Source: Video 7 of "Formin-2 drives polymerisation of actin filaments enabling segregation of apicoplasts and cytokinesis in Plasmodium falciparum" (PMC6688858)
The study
The authors express a fluorescent actin-binding nanobody ("chromobody") in the malaria parasite Plasmodium falciparum, growing inside human red blood cells, to follow filamentous actin in living parasites, and combine it with inducible gene deletion.

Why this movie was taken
It is part of testing the chromobody as an actin sensor. The parasites carry a pfact1 (actin-1) gene that rapamycin-activated DiCre recombinase can cut out. Ring stages were treated for 4 h with DMSO (control, top row) or rapamycin (RAP, to delete pfact1, bottom row) and imaged live after 40 h. Columns, left to right: CBEME (chromobody fused to emerald, green, binds filamentous actin), Mitotracker (red, mitochondria) and brightfield. The printed clock runs from 0 to 60 s. The caption gives a 5 µm scale bar, but none is visible in the first and last frames. White arrows are drawn on the DMSO green panel; the caption does not explain them.

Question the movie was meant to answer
How do the chromobody signal and the mitochondria look, and how do they behave over time, in control and rapamycin-treated parasites?

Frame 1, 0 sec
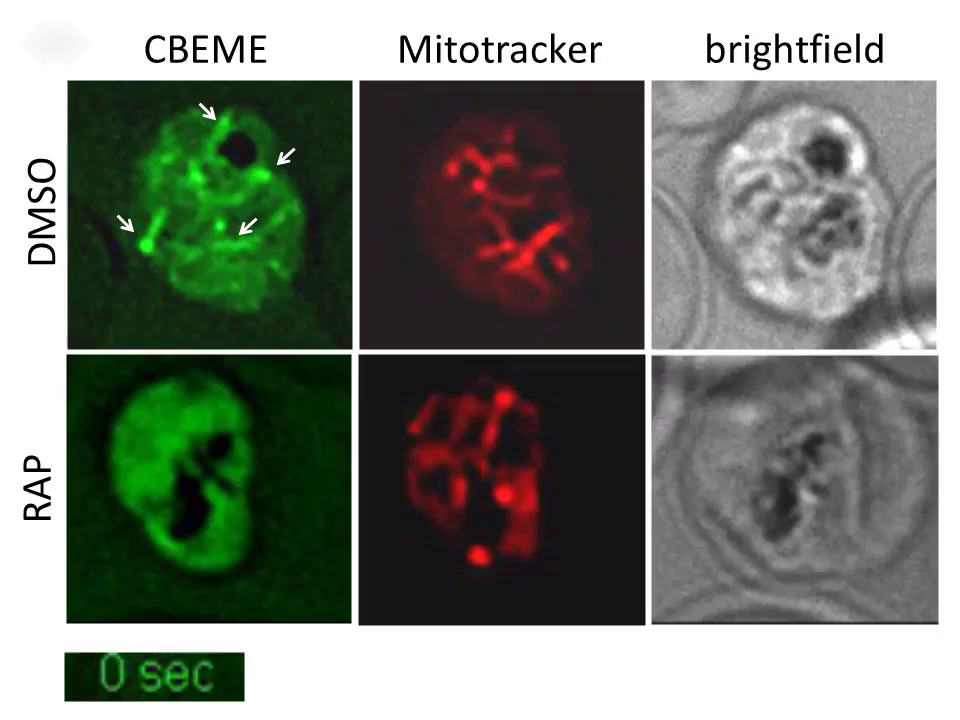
The system is *Plasmodium falciparum* growing inside human red blood cells, late enough in its cycle to have digested much haemoglobin and packed the waste haem into haemozoin, the dark pigment in brightfield. In other work, its actin-1 forms unstable filaments, and deleting pfact1 blocks apicoplast segregation, efficient daughter-cell separation and host-cell invasion (PMC5557482). The chromobody binds filaments, while unbound probe spreads through the cytoplasm. Deleting pfact1 therefore tests whether its structures really need actin, and Mitotracker, whose uptake depends on membrane potential, shows whether the mitochondrion stays organised and energised.

In the control parasite, the chromobody gathers on rods, curved strands and bright foci, some at the periphery and some deep inside, above a diffuse pool. Pigment forms a compact round body, which excludes the probe, and a looser cluster nearer the cell's middle; two pigment centres could mean two parasites share this host cell. The rapamycin-treated parasite has only smooth cytoplasmic signal, so the probe is present but apparently lacks filaments to bind. Its voids roughly match its pigment. Mitochondria are thin branched tubules in the control and thicker loops with round bright bodies after rapamycin. Stage, health or plane could explain that difference: fixed schizonts lacking actin-1 had mitochondria like controls (PMC5557482).

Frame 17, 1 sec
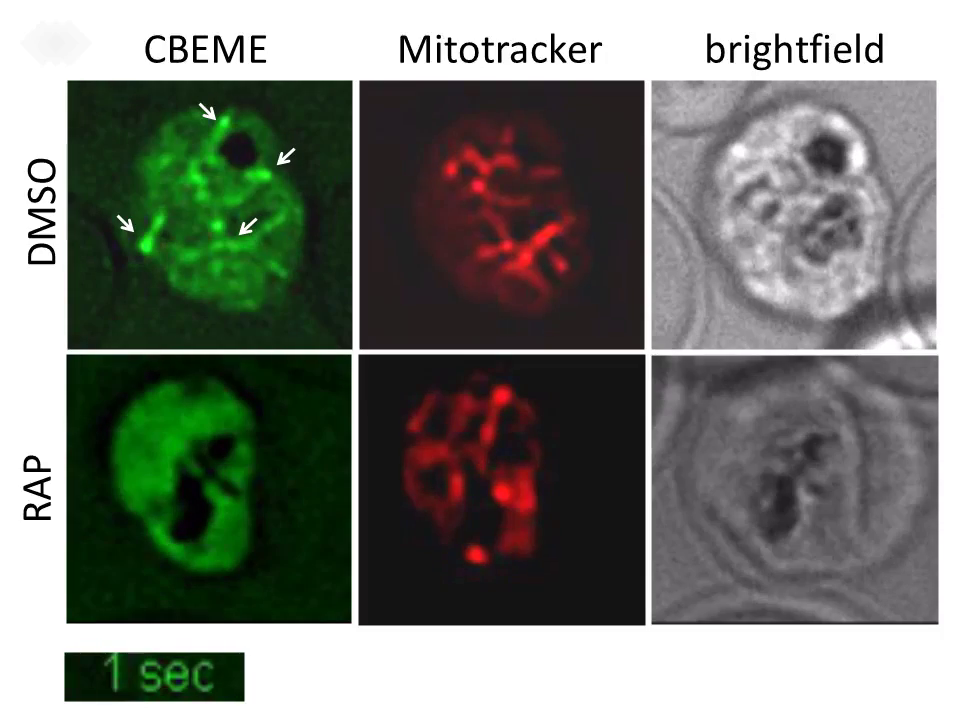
In the control parasite, the actin network dims and reshapes slightly within a second but does not come apart. The anchored-looking structures persist: the peripheral rod with its bright foot and the foci flanking the round pigment body stay in place. The finer strands change more. The curved strand below the pigment body becomes beaded, and the one at the innermost arrow dims a little while remaining continuous. Thin filaments are probably bending slightly out of the optical plane; local disassembly would look similar, and one step cannot separate these. The mitochondrial tubules keep the same layout, so whole-cell movement is an unlikely cause.

After rapamycin, the chromobody stays smooth, with no strand appearing, which supports the view that the control structures depend on actin-1. Its mitochondrial loops and round bodies keep their arrangement and shift only slightly, probably with the whole cell.

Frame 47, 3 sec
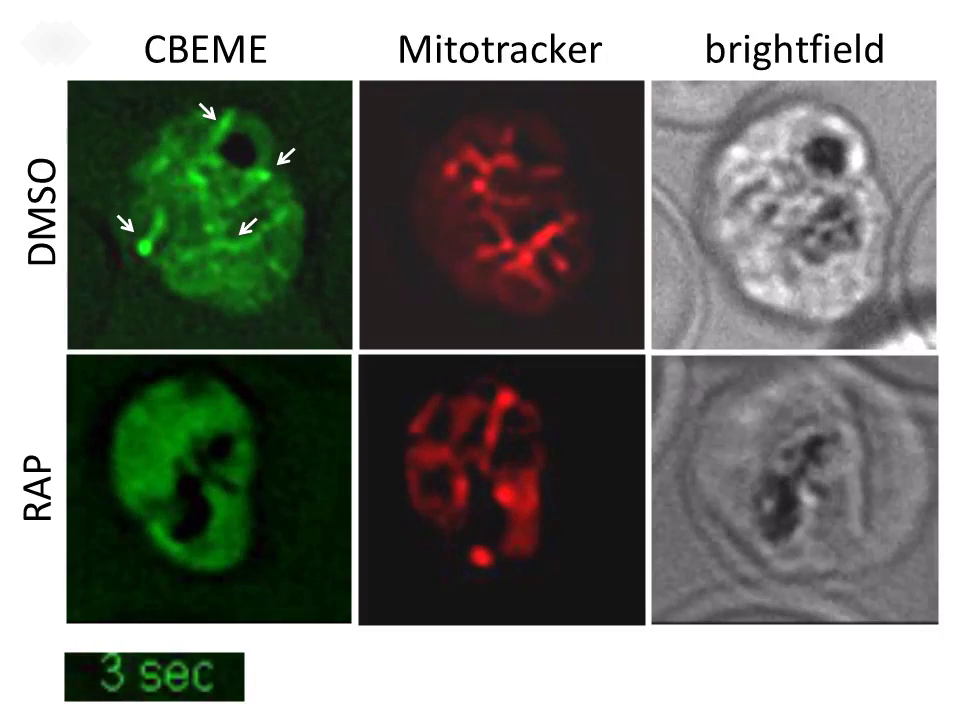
The fine actin network of the control parasite extends within two seconds. The strand at the innermost arrow lengthens away from the peripheral rod and almost reaches a short streak near the opposite edge of the cell. A filament rotating into the optical plane would do this, and so would growth or sliding of a neighbouring filament into line; the frames do not separate them. The peripheral rod stays put, but a dimmer stretch now lies between its compact foot and the shaft. The focus beside the round pigment body elongates, perhaps a filament tilting into view, while a small bright spot near the innermost arrow fades. The mitochondrial branches barely move, so these changes are largely specific to actin.

After rapamycin, the chromobody still forms no strands. Its voids change outline slightly, and the mitochondrial loops stay connected in much the same pattern; small focus changes or pigment motion could account for this.

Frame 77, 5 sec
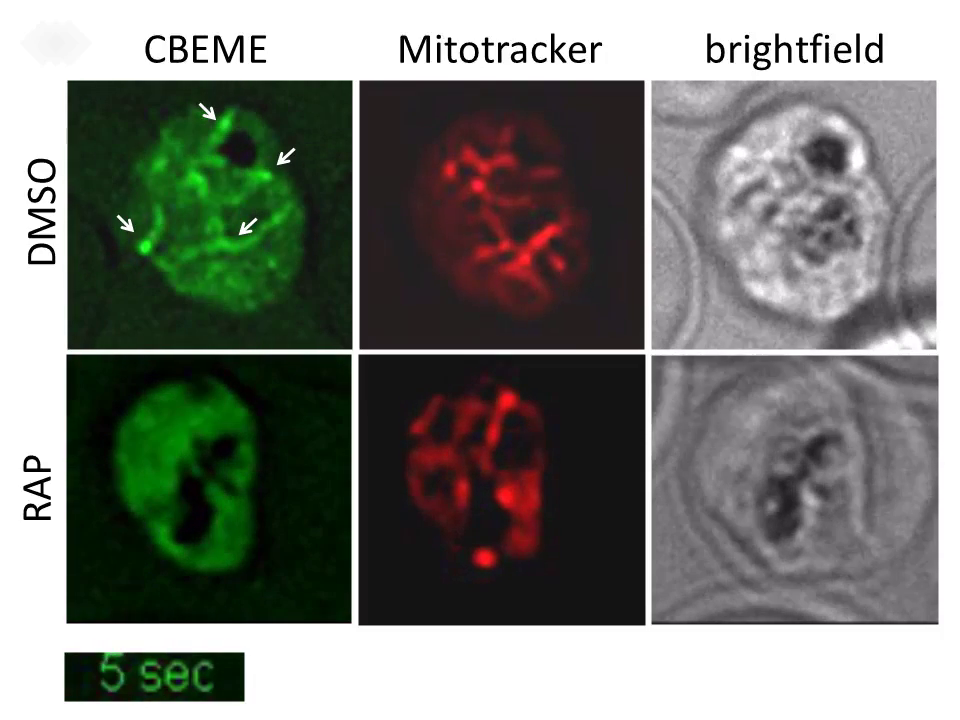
The control parasite's actin now forms a long cable-like path. The strand at the innermost arrow brightens and joins the streak near the opposite edge, making a nearly continuous curve across much of the cell, with a fainter stretch reaching toward the peripheral rod. Because both main parts existed beforehand, filaments bending into one plane or sliding together is more likely than new polymerisation over the whole length, though local growth or bundling could fill the gap. At the periphery, the foot stays bright while its link to the shaft is weakest near 4 s and partly fills by 5 s, so the separation was probably not a lasting break. The mitochondrial branches hold their layout and do not visibly follow the actin.

After rapamycin, the chromobody remains strand-free. Its voids lengthen and nearly join along the pigment, while the mitochondrial loops keep their pattern with a slight shift. Brightfield detail changes too, so slight tilting or refocusing probably explains this better than actin-driven remodelling.

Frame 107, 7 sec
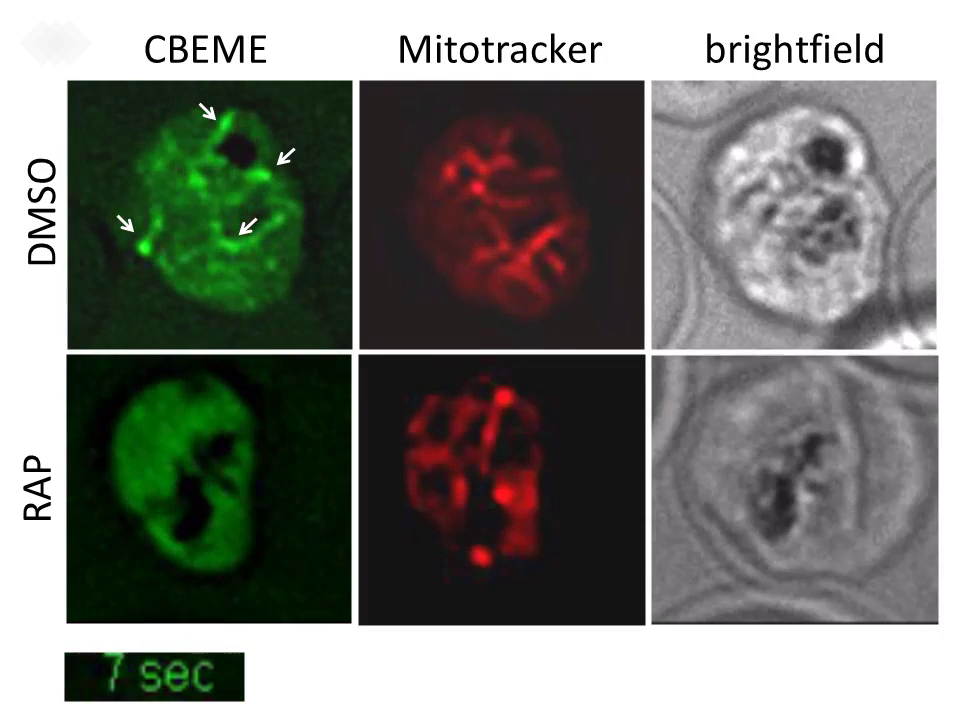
The long actin path in the control parasite weakens unevenly. The fainter stretch toward the peripheral rod fades first, while the piece at the innermost arrow brightens and its link to the streak near the opposite edge thins but is still traceable at 7 s. A transient alignment of separate filaments, or one filament partly leaving the optical plane, would explain this; disassembly of one end is also possible. The focus beside the round pigment body becomes a brighter short rod, and the peripheral foot stays in place.

The control mitochondrion begins to change. Mitotracker in its tubules falls about 15% from 5 to 7 s while the cytoplasmic signal rises by a similar fraction and the total barely changes. Brightfield detail stays as sharp, so dye is probably moving out of the mitochondrion. The branches keep their layout.

After rapamycin, the chromobody remains strand-free. The mitochondrial loops persist with no comparable loss of tubule signal.

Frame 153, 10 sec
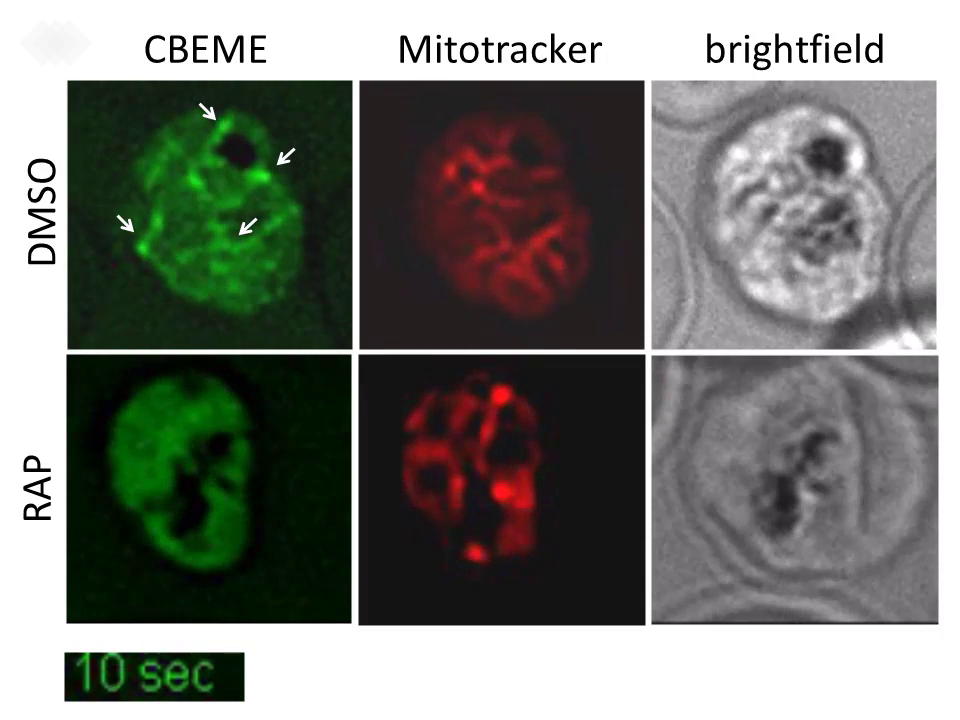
The control parasite's inner actin strand holds its course and then weakens. At the innermost arrow it stays bright at 8 and 9 s, still reaching toward the streak by the opposite edge, and by 10 s it has dimmed by roughly a third and looks beaded. A filament tilting gradually out of the optical plane would do this, as would partial disassembly. The focus beside the round pigment body and the peripheral rod hold their positions, as expected of anchored or bundled actin, although the rod's foot dims.

Mitotracker keeps leaving the control tubules. The brightest tubule signal falls another sixth between 7 and 10 s, the cytoplasmic haze rises, and the cell's total stays level. Bleaching would lower the total, and brightfield and actin detail remain sharp, so neither bleaching nor focus explains it well; falling membrane potential is the likeliest cause. The branches keep their layout.

After rapamycin, the chromobody still forms no strands. The loops stay bright and shift slightly with the parasite, probably through drift or tilt.

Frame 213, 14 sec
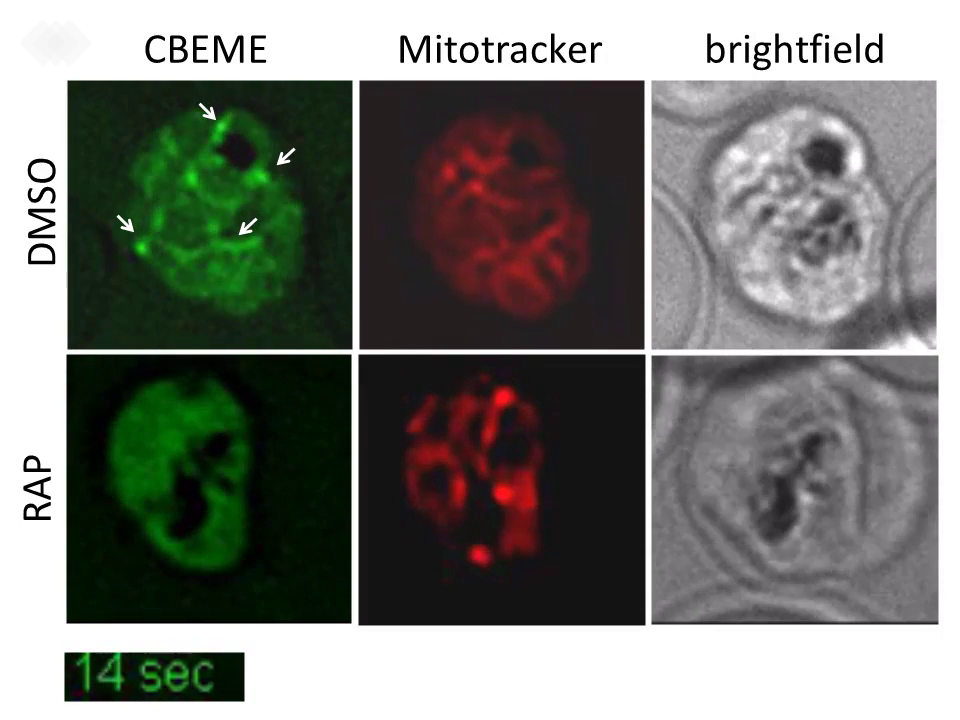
The control parasite's inner actin sharpens into one long curved strand at 14 s, running from the innermost arrow across the cell toward the foot of the peripheral rod. Fainter pieces already lay along this course at 11-12 s before blurring at 13 s, so a largely pre-existing filament moving back into the optical plane, or pieces aligning, is more likely than growth from scratch, though fast annealing remains possible. Meanwhile the streak near the opposite edge fades away by about 13 s, so the visible path has changed: it now runs from the arrow to the foot's side of the cell. The peripheral shaft dims and separates from its foot.

The control tubules continue to lose Mitotracker to the cytoplasm, with the total unchanged and the branch layout kept, which still points to dye release rather than bleaching or focus.

After rapamycin, the chromobody still forms no strands; the mitochondrial loops persist, with small shifts that probably reflect drift or tilt.

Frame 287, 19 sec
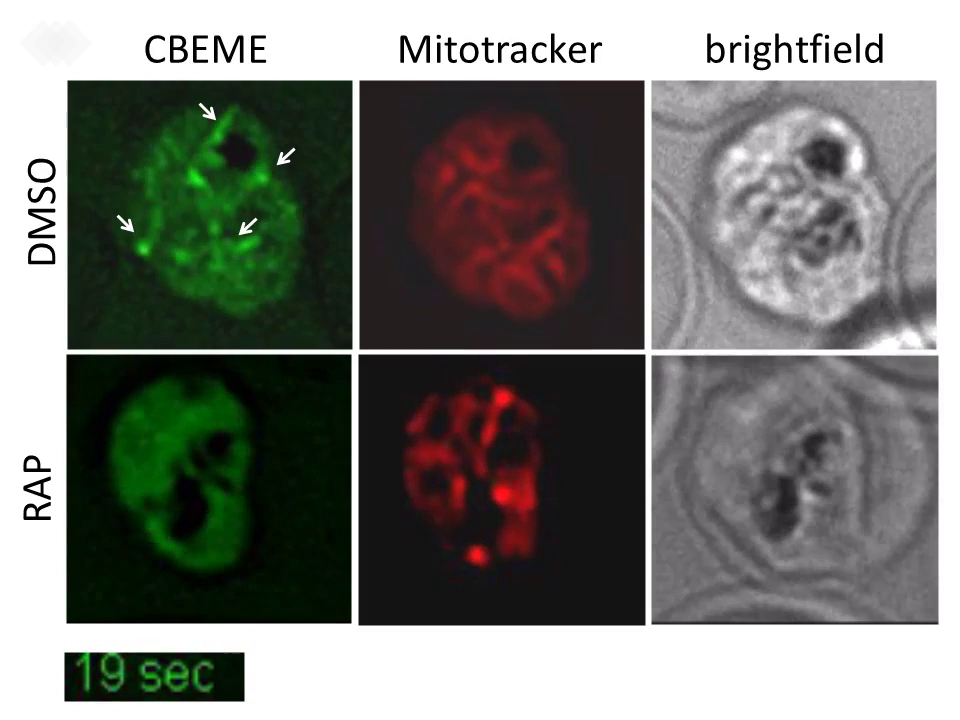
The control parasite's inner actin strand stays continuous until about 16 s, then loses its middle. By 17-19 s a short thick segment remains at the innermost arrow and a focus at the end nearer the peripheral foot, with only weak signal between. Loss from the middle fits a bowed filament dipping out of the optical plane, but also severing. The rod's foot dims near 18 s and is bright again by 19 s without leaving its site, which supports anchoring. The rod along the round pigment body extends.

Mitotracker release from the control tubules levels off at about 16-19 s. Tubule peaks have fallen by nearly half since 5 s, cytoplasmic haze has risen about 60%, and the total is almost unchanged. Mitotracker Red leaves light-damaged, depolarising mitochondria in mammalian cells (PMC8161535); the same probably happened here, though potential was not measured.

After rapamycin, the chromobody remains strand-free. The mitochondrial loops keep their dye and their sharpness, and shift slightly with the parasite.

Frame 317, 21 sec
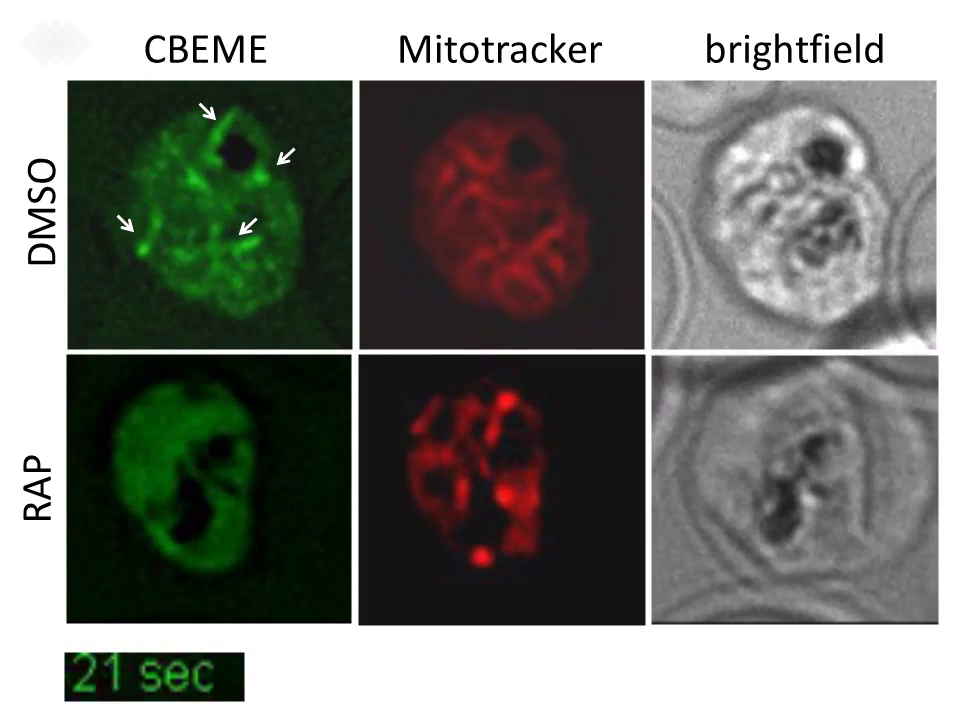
The control parasite's actin stays in its broken-up state, with small pieces reorienting rather than a long strand re-forming. The segment at the innermost arrow persists and looks slightly longer and clearer by 21 s; the focus nearer the peripheral foot also remains, with little signal between them. Because the arrow end keeps surviving while the middle of the path comes and goes, it may be anchored or bundled there, though it could simply lie nearer the optical plane. The peripheral rod's lower shaft sharpens again above its fixed foot, so its earlier fading was probably not a permanent loss. The mitochondrial branches hold their layout, and their Mitotracker level is now steady.

After rapamycin, the chromobody remains strand-free. The voids, mitochondrial loops and round bodies shift together by a small amount, while the pigment clumps change outline in brightfield. Drift with slight tilt or refocusing explains this without internal remodelling.

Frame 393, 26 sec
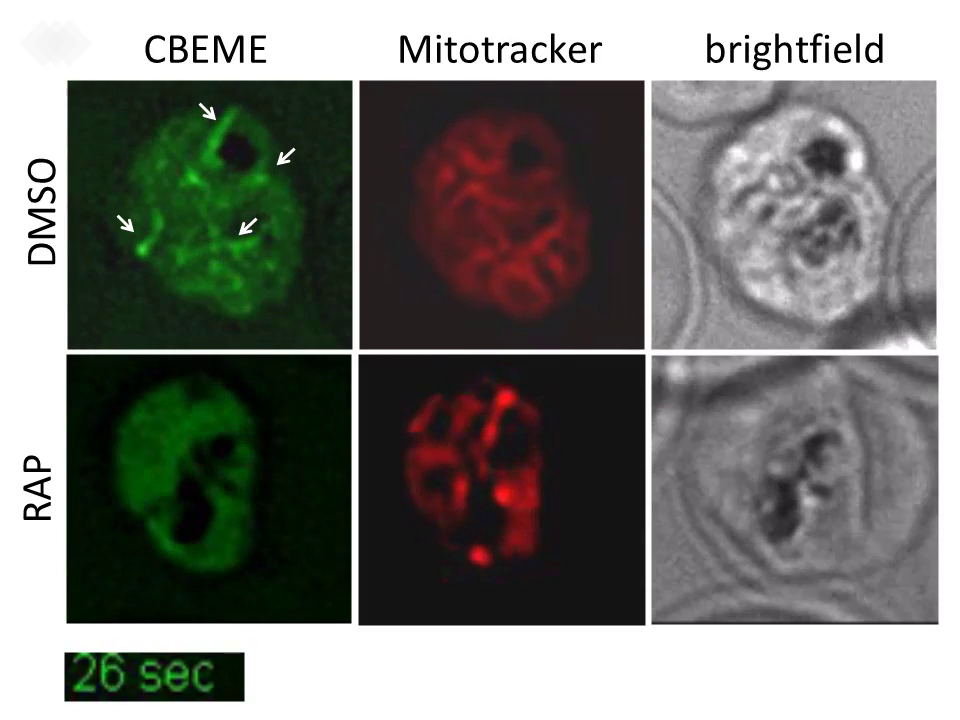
The control parasite's inner actin begins to bridge its gap again. The short thick segment at the innermost arrow stays bright, and from about 24 s a thin line extends from it toward the focus near the peripheral foot, so by 26 s much of the earlier long path is traceable. Because both ends persisted through the break, the middle of one filament swinging back into the optical plane is likely, though annealing between two pieces would look the same. The peripheral rod and its foot form one continuous, bowed strand, which supports a flexible filament or bundle on a fixed base. Along the round pigment body, the rod looks longer and more even, while the focus on that body's other side dims. The mitochondrial branches hold their layout, so actin is moving largely independently of them.

After rapamycin, the chromobody remains strand-free and the mitochondrial loops and round bodies persist. The parasite's edge gains a slight notch while the host-cell outline shifts in brightfield, probably reflecting passive deformation, tilt or focus.

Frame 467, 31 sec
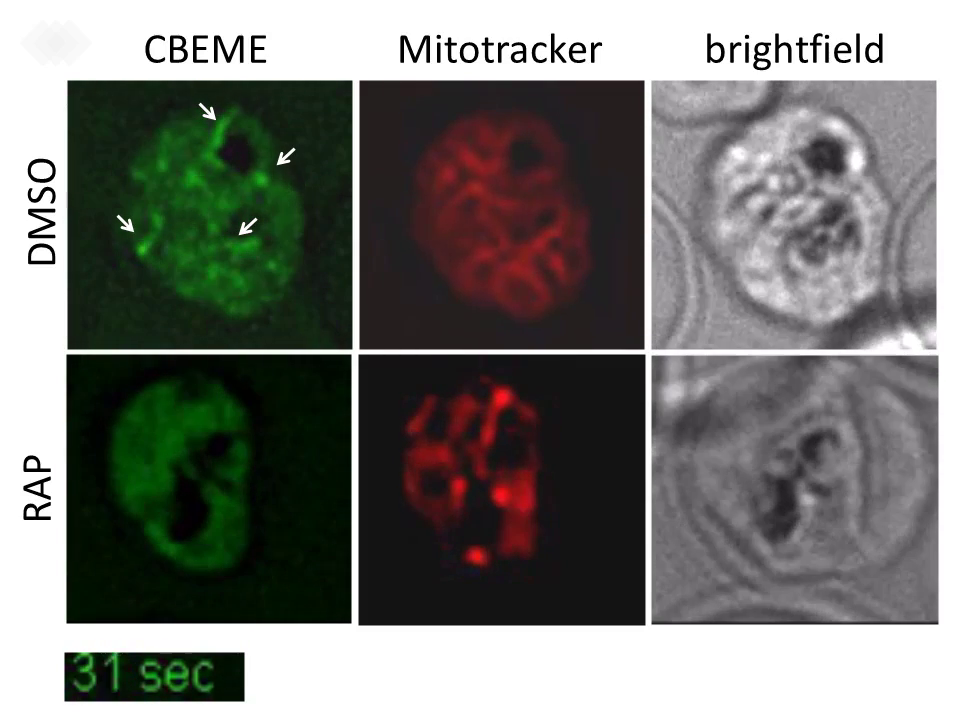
The control parasite's long inner strand is clearest at 27-28 s, then loses its middle again. By 29-31 s a thick segment remains at the innermost arrow while the stretch toward the peripheral foot fades to weak patches. The same break in the same place again suggests a bowed filament whose middle dips out of the optical plane, although repeated severing is possible, and it strengthens the idea that the arrow end is held or bundled. That segment now lines the edge of a dark region in the chromobody signal that has been widening over the looser pigment cluster, so it may lie against the digestive vacuole. At the periphery, the link between foot and upper shaft weakens while the foot stays put. The focus across the round pigment body brightens again. Mitochondrial branches keep their layout.

After rapamycin, the chromobody remains strand-free. Parasite, voids and mitochondrial loops shift slightly together while the brightfield cell outlines also change, which suggests passive drift or tilt without internal reorganisation.

